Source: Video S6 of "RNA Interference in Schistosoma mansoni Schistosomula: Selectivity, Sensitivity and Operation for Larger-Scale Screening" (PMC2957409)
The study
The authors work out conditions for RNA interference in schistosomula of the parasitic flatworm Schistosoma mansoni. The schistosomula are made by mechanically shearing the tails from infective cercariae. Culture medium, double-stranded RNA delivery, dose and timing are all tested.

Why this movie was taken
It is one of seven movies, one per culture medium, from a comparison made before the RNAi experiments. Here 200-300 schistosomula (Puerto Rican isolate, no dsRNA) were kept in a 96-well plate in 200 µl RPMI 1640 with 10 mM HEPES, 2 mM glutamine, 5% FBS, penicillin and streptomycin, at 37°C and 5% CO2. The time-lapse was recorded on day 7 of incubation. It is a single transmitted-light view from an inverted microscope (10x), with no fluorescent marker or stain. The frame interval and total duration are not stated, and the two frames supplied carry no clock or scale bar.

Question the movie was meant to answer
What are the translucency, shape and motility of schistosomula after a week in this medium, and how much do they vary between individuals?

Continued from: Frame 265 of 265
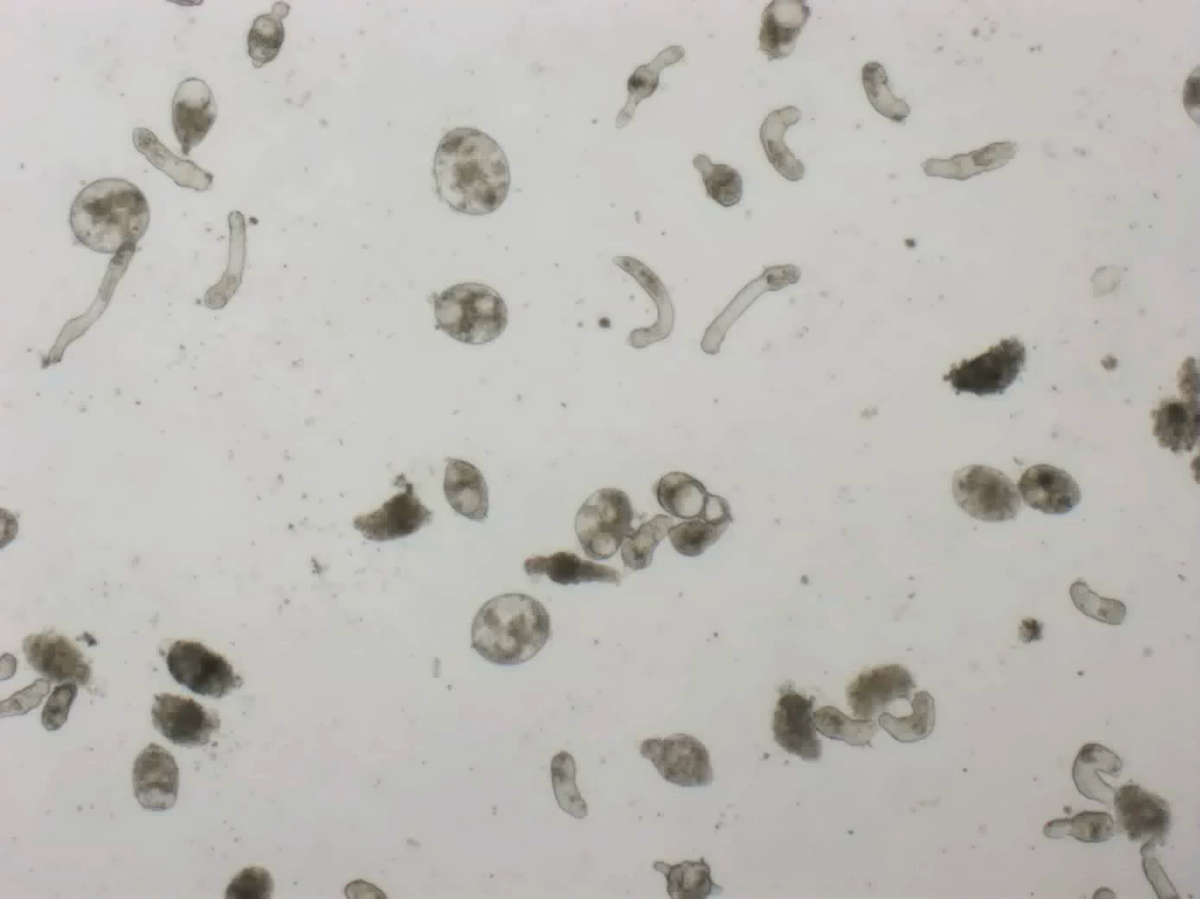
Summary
A schistosomulum changes shape by working opposed muscle layers beneath its living tegument: circular contraction lengthens the body, and longitudinal contraction shortens or bends it. Muscle roles here are inferred from shape. At frame 1 the larvae had already diverged into clear slender or constricted bodies, swollen spheres and ragged granular bodies, and this mix persisted to frame 265.

Only a minority, about 20 of just over 50 bodies in view, reshaped themselves, each largely on its own timing. The long process beside one sphere hooked by frame 78, reached outward by 155, and was nearly straight again by 265. The clear larva in the lower edge group alternated between open hook (52, 197) and nearly closed curl (155, 234). In the central group, the tapered dark larva drew in its point by 97, pushed it out by 126, and repeated this cycle, ending extended against the blister. Contact probably shifted passive neighbours, most clearly at 261. Isolated spheres and granular bodies showed no contraction, and no larva clearly crawled.

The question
The movie answers partly. After a week, translucency and shape vary widely, from clear smooth larvae to vacuolated spheres and opaque, probably dead bodies; frames 1 and 265 show this clearly. In other work, heavy granulation and an irregular tegument marked dead larvae, and most larvae in serum-free RPMI were damaged or dead by day 3 (PMC6375649). Motility is slow, intermittent and in place. It is found in nearly all the clear, elongated larvae, though three of them (one of these late in the movie with little else changing) moved only slightly, and in very few opaque ones. Variation between individuals is therefore large.

In the same study's Basch medium movie almost every larva is clear, elongated and bending, so this mixed state is not simply what a week in culture produces. Those larvae also bend largely in place, so absence of crawling is not a sign of damage here.

Rates cannot be given without a frame interval. Still larvae may be alive, since no viability marker was used. One field per medium, without an earlier time point, cannot prove that the medium caused the damage.

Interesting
1. Appearance mostly predicts activity, with a clear exception: the tapered dark larva cycles repeatedly, whereas other dark bodies are still. Its opacity may reflect gut contents, density or early damage rather than death. I am confident of the exception, not its cause. Motility scoring of individual larvae followed by viability dyes would test it.

2. The sphere and its moving process never separate, and this sphere shifts slightly as the process works while isolated spheres do not. They could be one animal with a swollen, failed region and working muscle elsewhere, or two adhering larvae. I am unsure. Focal sectioning, membrane and nuclear labels, or gentle separation would decide.

3. Three isolated spheres keep their outline area within 2% from frame 1 to 265, so swelling may have reached a stable state behind an intact, soft boundary; alternatively, the movie may be too short to show growth. The constancy is clear; the explanation is tentative. Shifting medium osmolarity while measuring volume and propidium iodide entry would test whether the tegument still acts as a barrier.

